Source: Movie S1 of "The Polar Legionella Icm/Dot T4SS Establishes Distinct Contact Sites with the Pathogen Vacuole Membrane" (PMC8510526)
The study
The authors infect amoebae and HeLa cells with L. pneumophila, a bacterium that lives inside host cells in a membrane-bound compartment, the Legionella-containing vacuole. They use cryo-electron tomography and confocal fluorescence microscopy to study how the bacterium and its Icm/Dot type IV secretion system relate to the vacuole membrane.

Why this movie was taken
It is the wild-type (strain JR32) case of a live-imaging set; companion movies show secretion-system mutants. A Dictyostelium discoideum Ax3 amoeba was infected for 2 h (MOI 5), then recorded for about 60 s by confocal microscopy; images were deconvolved. The amoeba makes P4C-mCherry, a probe for the lipid PtdIns(4)P, and AmtA-GFP, an endosomal marker; the bacteria make mCerulean. Colours are not stated; from the fluorophores, orange is probably P4C-mCherry, green AmtA-GFP and blue mCerulean (bacterium). Single panel. Scale bar 1 µm; printed clock runs from 0 to 58 s.

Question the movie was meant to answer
How does the bacterium behave within its vacuole over about a minute, and how are its ends placed relative to the vacuole membrane?

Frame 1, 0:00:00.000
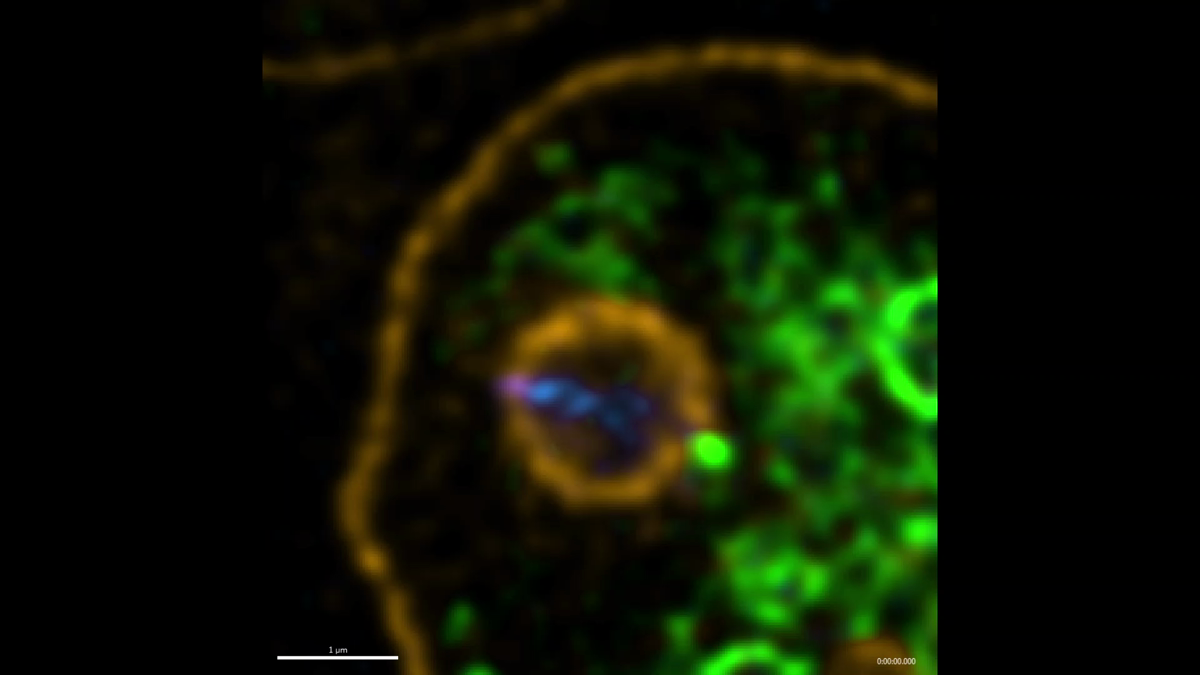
A *Dictyostelium* amoeba holds a wild-type *Legionella* inside its Legionella-containing vacuole, two hours into infection. From other work, the bacterium injects effector proteins through the Icm/Dot secretion system, which sits mainly at its poles (PMC7029142). These effectors divert the vacuole from lysosomal delivery and enrich its membrane in PtdIns(4)P, a lipid the host otherwise carries mainly on the Golgi, the plasma membrane and some endosomes (PMC6299486). The movie asks whether a bacterium with a working secretion system keeps a pole against the vacuole membrane or moves freely.

The vacuole already has its remodelled identity: P4C outlines a nearly complete but soft-edged ring about 1.5 µm across, as well as the amoeba's plasma membrane. AmtA is largely absent from this ring but marks the crowded endosomes deeper in the cell, so the vacuole appears distinct from them; a second P4C-positive body lies among those endosomes. One compact AmtA-positive endosome lies against the vacuole's inward side; one frame cannot say whether it is docked, fusing or passing.

The bacterium spans the lumen obliquely. Its brighter end, facing the plasma membrane, overlaps the P4C ring, suggesting close polar contact, though light microscopy cannot resolve a true tether. The other end fades before the opposite membrane, perhaps because the cell tilts out of focus, so its contact there is uncertain.

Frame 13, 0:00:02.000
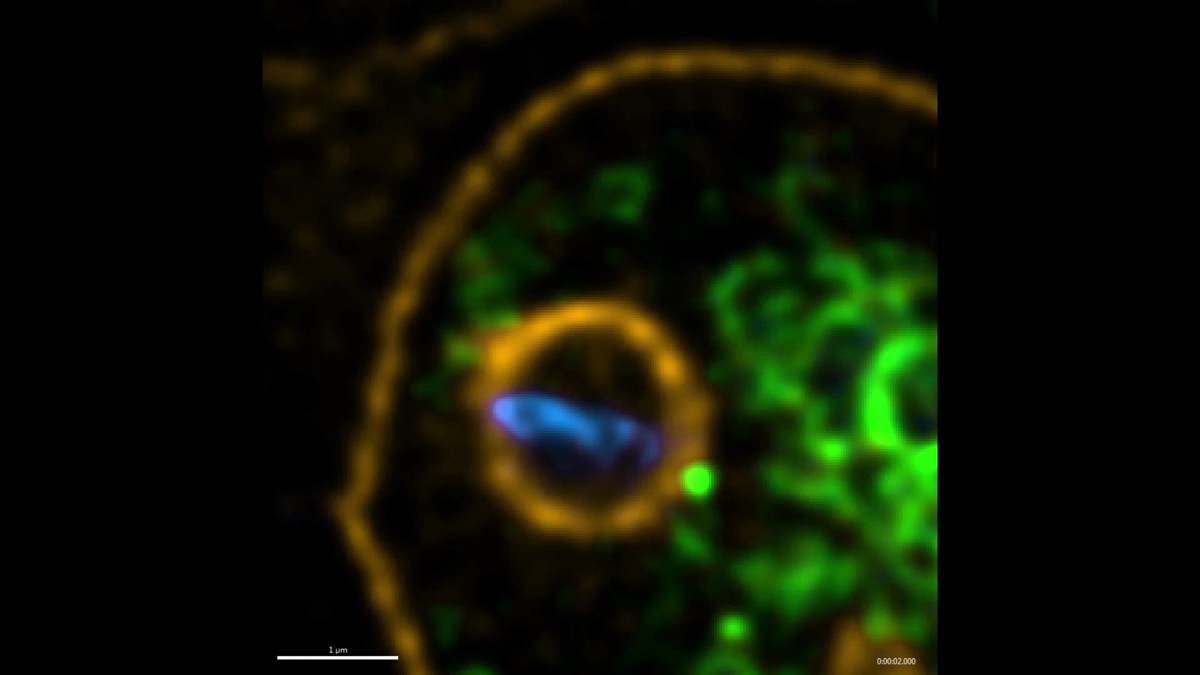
The bacterium holds its place while its vacuole comes into fuller view and the host's endosomes rearrange around it. The P4C ring sharpens, brightens and widens from about 1.5 to 1.7 µm in two seconds. That is probably the imaging plane moving nearer the vacuole's equator, because the bacterium's mCerulean brightens in step and cannot be made this quickly. Meanwhile the long axis turns only about 5°, and the pole facing the plasma membrane stays against the P4C-positive membrane even as the whole vacuole shifts about 0.2 µm. A freely tumbling rod might be expected to lose that alignment, so this fits polar attachment, but two seconds is short and a tight fit across the lumen could also hold it. The opposite pole now shows more clearly, reaching almost to the far membrane, so its earlier fading was probably tilt or focus.

The AmtA-positive endosome keeps its place on the vacuole's surface as the vacuole moves, while deeper endosomes change shape and position within a second. That favours docking over chance passage. AmtA has not visibly spread into the P4C ring, so there is no sign of fusion. Another faint AmtA-positive compartment now touches the vacuole's plasma membrane-facing shoulder, perhaps only in passing.

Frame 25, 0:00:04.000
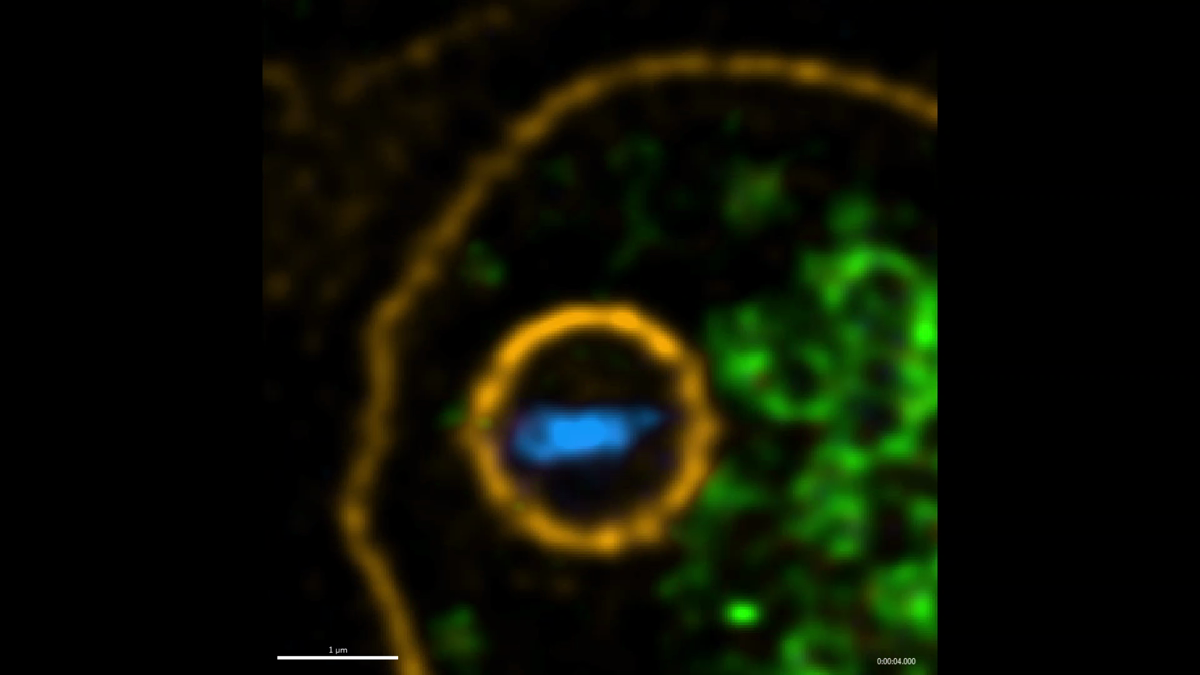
The bacterium swings by roughly 18°, spread over both seconds, but the vacuole may be turning with it. By 3 s the plasma membrane-facing shoulder of the ring has thickened into a P4C-rich swelling, with a compact AmtA endosome outside it. Between 3 and 4 s this swelling moves round the ring in the same direction as the rod and by a similar few degrees. A vacuole that rolls would carry an attached or wedged rod round, so the swing alone does not show that the bacterium is loose.

The pole facing the plasma membrane nevertheless leaves its overlap with the P4C ring, and a narrow dark gap now separates each end from the membrane. This weakens the earlier case for firm polar attachment. However, the ring is still widening, to about 1.85 µm, so the imaging plane is still nearing the equator. mCerulean also probably omits the envelope, and a tilting pole can leave focus, so a close contact could persist unseen.

The AmtA-positive endosomes at the vacuole are changeable. The inward one stretches away from the membrane while still touching it, then leaves only diffuse signal a second later; the plasma membrane-side one leaves only a trace. Departure or loss of focus is likely; fusion is not excluded, since so little AmtA would be diluted in the ring, which remains P4C-rich.

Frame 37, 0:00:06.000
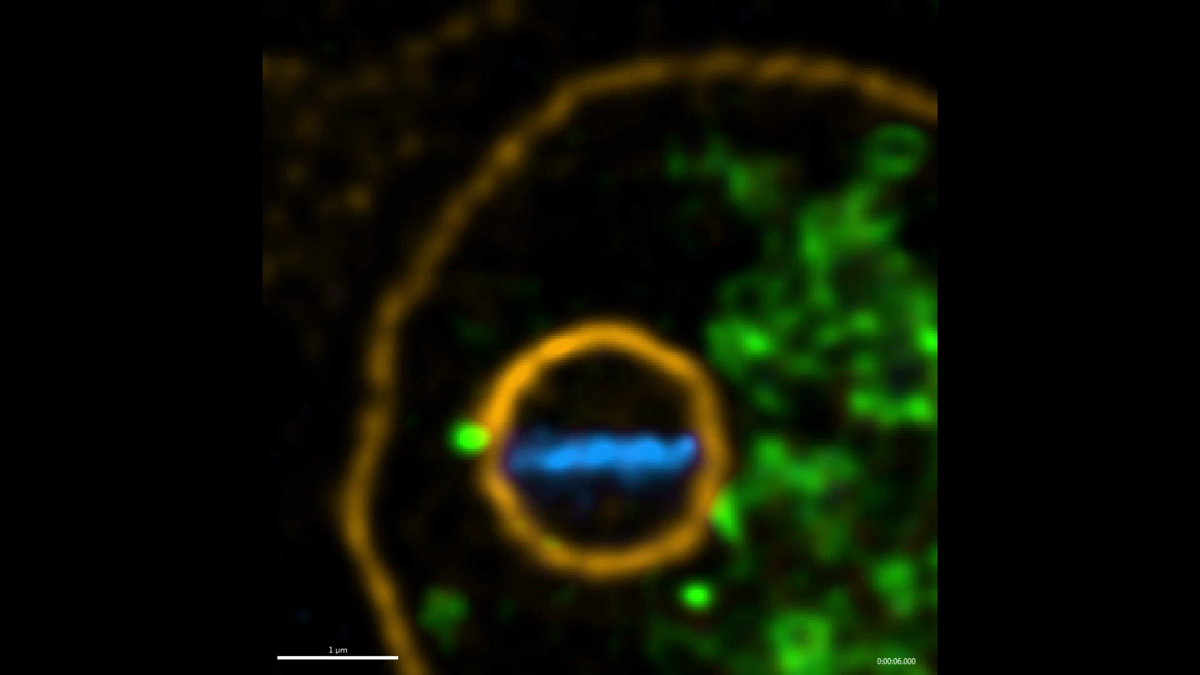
The bacterium settles back with both poles at the vacuole membrane, spanning the lumen almost completely. Its visible length rises from about 1.2 to 1.6 µm in two seconds, far too fast for growth, so the rod has probably levelled into the focal plane. The inward pole gains most, nearly meeting the P4C ring by one second and touching it by two, while the long axis hardly turns. The gaps seen at 4 s therefore probably reflected tilt at least in part. The vacuole, now a steady 1.9 µm across, drifts about 0.2 µm and the bacterium moves with it, which fits polar tethering, though a rod this long could simply be wedged across the lumen.

AmtA-positive endosomes again press on the P4C ring at the places they occupied at 3 s. One brightens at the plasma membrane-facing site; the other reappears on the inward flank within a few degrees of its old position, then flattens against it. Contacts therefore persist or recur at fixed sites, and the losses at 4 s were more likely loss of focus than departure. AmtA still does not visibly spread around the ring.

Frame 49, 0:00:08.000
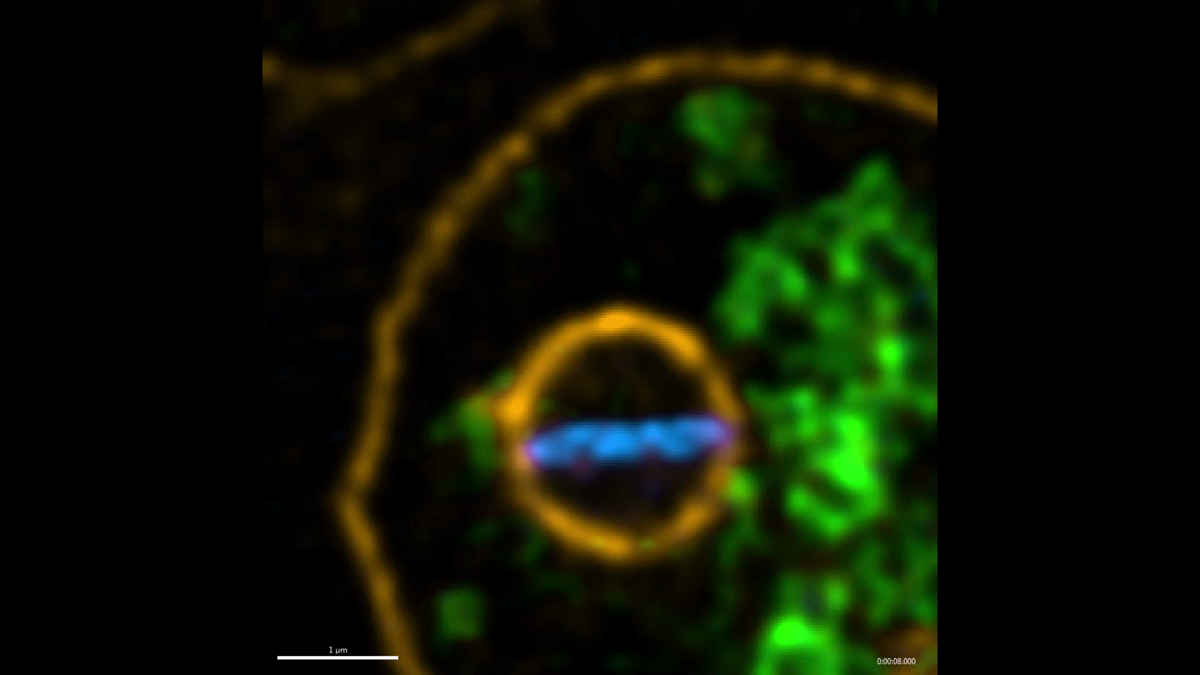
The bacterium now bridges the vacuole pole to pole, and both ends overlap the P4C ring. At 7 s the rod lies level with its poles just inside the membrane. By 8 s the inward pole has pushed into the ring, which looks slightly angular there, while the axis has turned only about 5°. The vacuole shifts about 0.2 µm inward and the bacterium goes with it, so the two behave as a unit. Contact at both poles fits Icm/Dot-based tethering, but a rod as long as the lumen is wide could also be wedged.

On the plasma membrane-facing side, the P4C-rich swelling first seen at 3 s stands out again at the same place on the ring by 7 s and becomes a short outward projection by 8 s, with diffuse AmtA patches replacing the compact endosome. In other work, vacuoles capture PtdIns(4)P-positive vesicles (PMC6299486), so this may be a docked one, although a membrane bud would look similar. The inward AmtA contact weakens, then a small spot returns, again without spreading around the ring.

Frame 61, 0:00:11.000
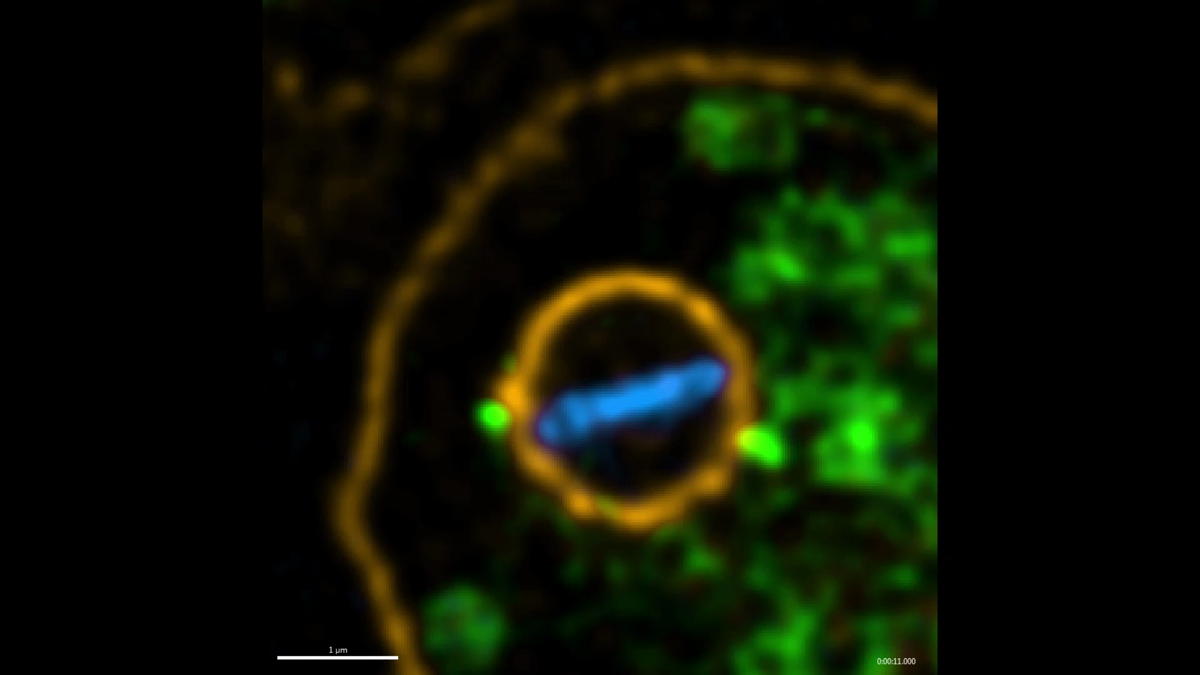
The bacterium and its vacuole now turn together, with both poles staying close to the vacuole membrane. Until 9 s the rod still bridges the lumen with its inward pole overlapping the P4C ring. By 11 s the long axis has turned about 12° and both poles end just inside the membrane, while the vacuole drifts about 0.3 µm. The P4C-rich swelling moves round the ring by about the same angle in the same direction, and the inward AmtA endosome goes part of the way. The whole vacuole is therefore probably rolling, carrying the bacterium; polar tethers would do this, and so would a snug fit.

AmtA-positive endosomes on opposite flanks become compact and brighter, and both remain at the vacuole as it moves. This favours sustained docking, although endosomes may still be exchanging at these sites. The inward one overlaps P4C at its tip, from blur or possibly shared membrane; AmtA still does not spread around the ring, so full fusion is not visible. The P4C projection has shortened but not detached, so budding is not shown.

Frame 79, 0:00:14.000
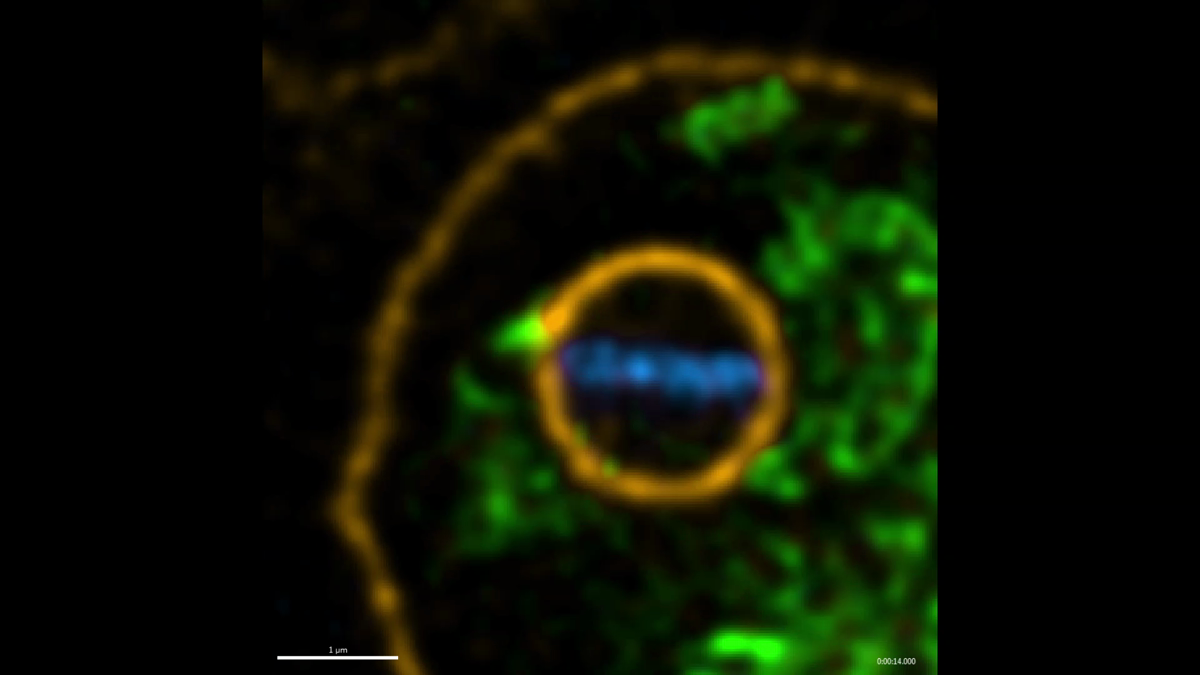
The vacuole reverses its roll and carries its bacterium with it as one body. The rod turns about 7° further until 12 s, then swings back by about 20° in the next second and a few degrees more by 14 s. The P4C-rich swelling and its attached AmtA-positive endosome do the same, at each step in the same direction and by nearly the same angle. Both poles stay against the membrane while the vacuole drifts about 0.3 µm. Such close matching favours polar attachment over a loose bacterium, though a wedged rod would also be carried round. The rod's dimming and broadening at 13 s probably reflect tilt or motion blur.

The plasma membrane-side endosome stays docked throughout and is drawn into a taper by 14 s, perhaps pulled by host motors. The inward endosome shines at 12 s and fades by 13 s; the AmtA patch at 14 s lies about 28° farther round, the same turn the rod has made since 12 s. It is therefore probably the same docked endosome carried by the rolling membrane.

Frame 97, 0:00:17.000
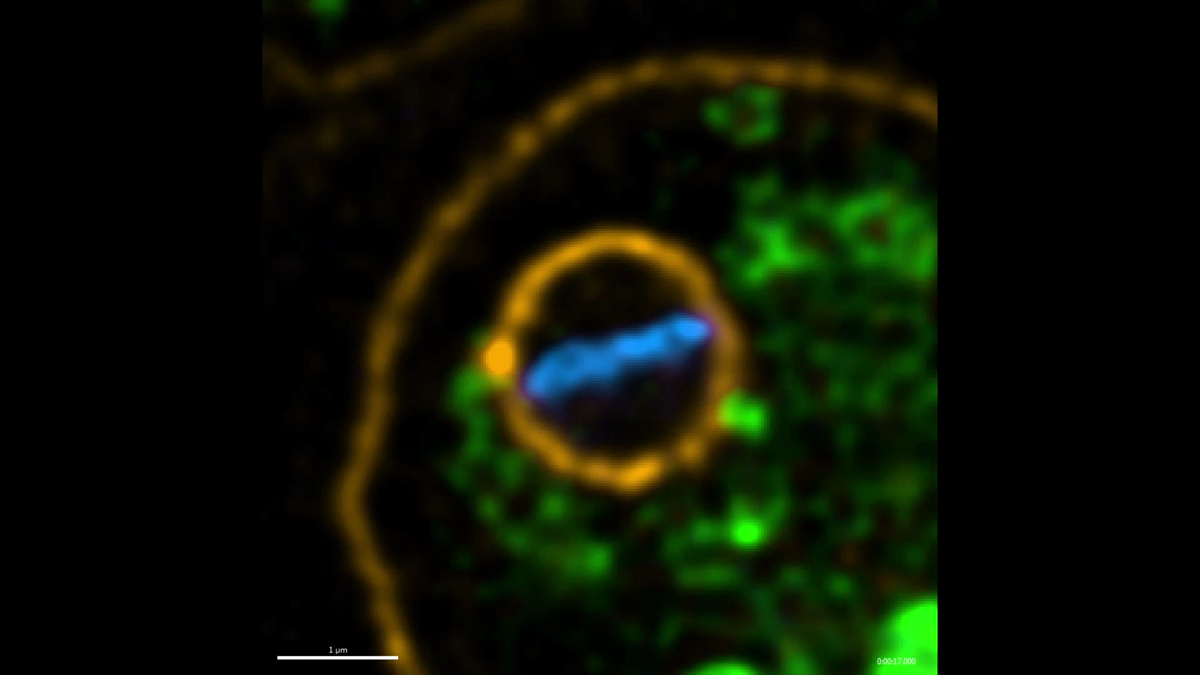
The vacuole keeps rolling as a unit with its bacterium, and the evidence is now stronger. The rod turns about 25°, fastest between 15 and 16 s; the P4C-rich swelling goes round by about the same angle, and the inward AmtA patch by roughly 20°. The vacuole also moves about 0.4 µm toward the plasma membrane, mostly after 15 s. Host motors or cytoplasmic flow could drive this. Both poles stay at or just inside the membrane, but shared rotation still cannot separate polar tethering from wedging.

The plasma membrane-side contact is being remodelled. P4C draws out into a wedge, then rounds into a bright body against the ring by 17 s, while the tapered AmtA endosome shrinks to faint traces. This could be a captured PtdIns(4)P vesicle or a bud; neither fusion nor scission is visible. The inward endosome becomes compact at a locally weakened, dented stretch of ring at 16 s, then stands outside it, so AmtA still has not spread.

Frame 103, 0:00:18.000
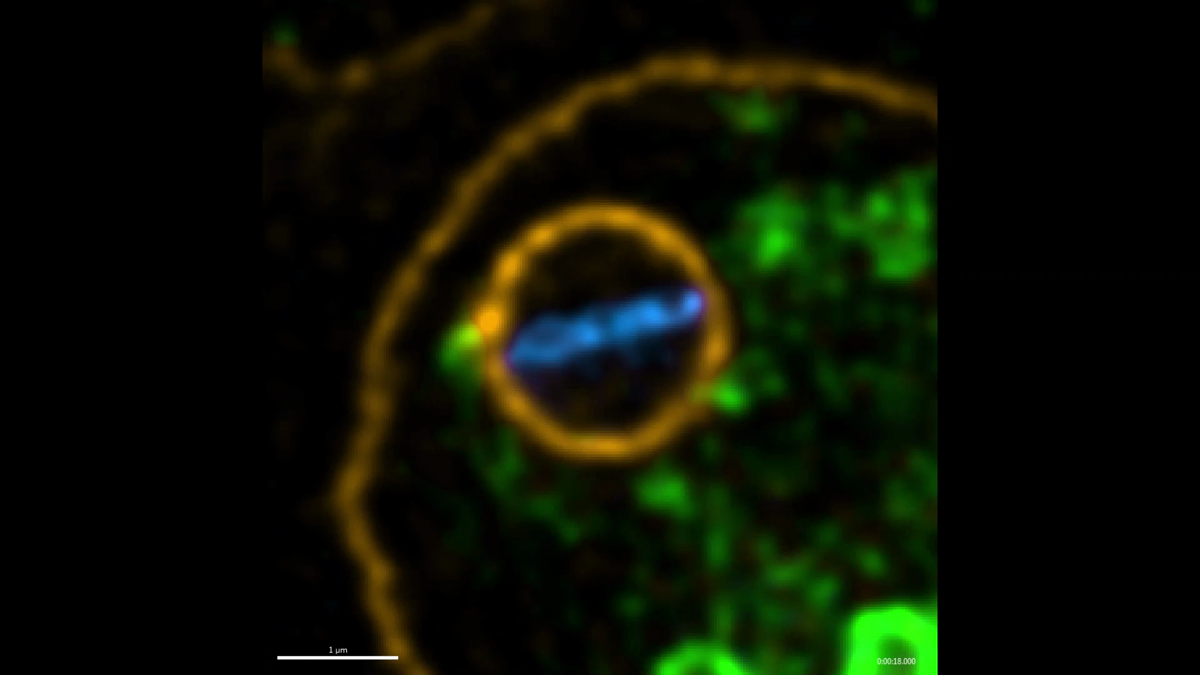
The vacuole now moves bodily toward the plasma membrane without much rolling, and the bacterium goes with it. Both shift about 0.25 µm in one second while the rod's long axis turns by no more than a degree or two and both poles stay at the P4C ring. The turning of the previous seconds has therefore paused while the drift continues, so rolling and translation need not be coupled. The bacterium does not lag or slip inside the lumen, as expected for polar tethers, but also for a wedged rod.

The attached P4C body becomes smaller and sits closer into the ring, while a compact AmtA-positive endosome reappears against its outer face, with the two signals overlapping. The "shrinking" endosome of 17 s was thus probably out of focus or reshaped, not consumed. The inward endosome sends a faint AmtA extension into a P4C-weak stretch of ring. This could be close docking or early membrane continuity, but AmtA has not spread.

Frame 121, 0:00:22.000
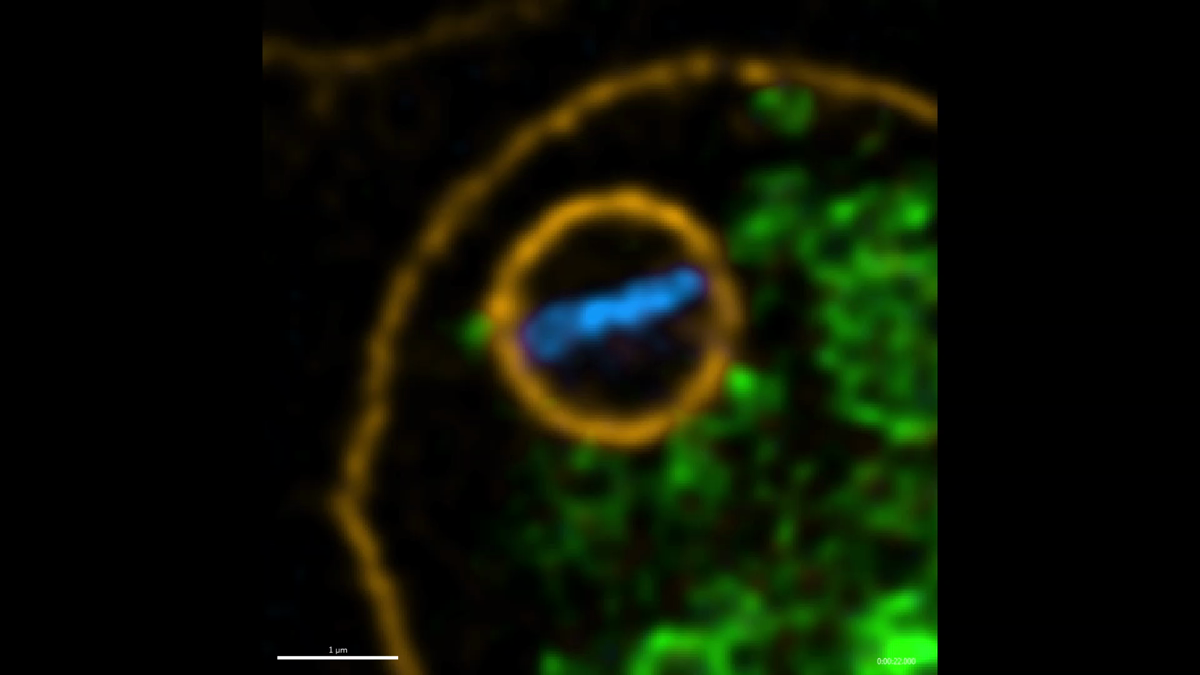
The bacterium rocks back and forth while its vacuole turns in the same sense, so polar attachment or wedging still fits, but the coupling looks less rigid. By 19 s the rod has turned about 10°, and by 22 s it has swung back slightly past its 18 s angle. The P4C swelling reverses with it and the inward endosome only slightly, not always by equal angles, so the bacterium may pivot or tilt a little within the rolling vacuole. Both poles remain close, though the rod looks slightly shorter and sits just inside the P4C ring at 22 s. The drift toward the plasma membrane stops and slightly reverses, so it was not sustained directed transport.

Both AmtA-positive endosomes stay at their sites, favouring lasting docking. The inward one brightens sharply at 21 s without its faint extension, weakening the case for membrane continuity. The P4C body flattens into the ring by 22 s, by merging, retraction or loss of focus; no detached bud is seen.

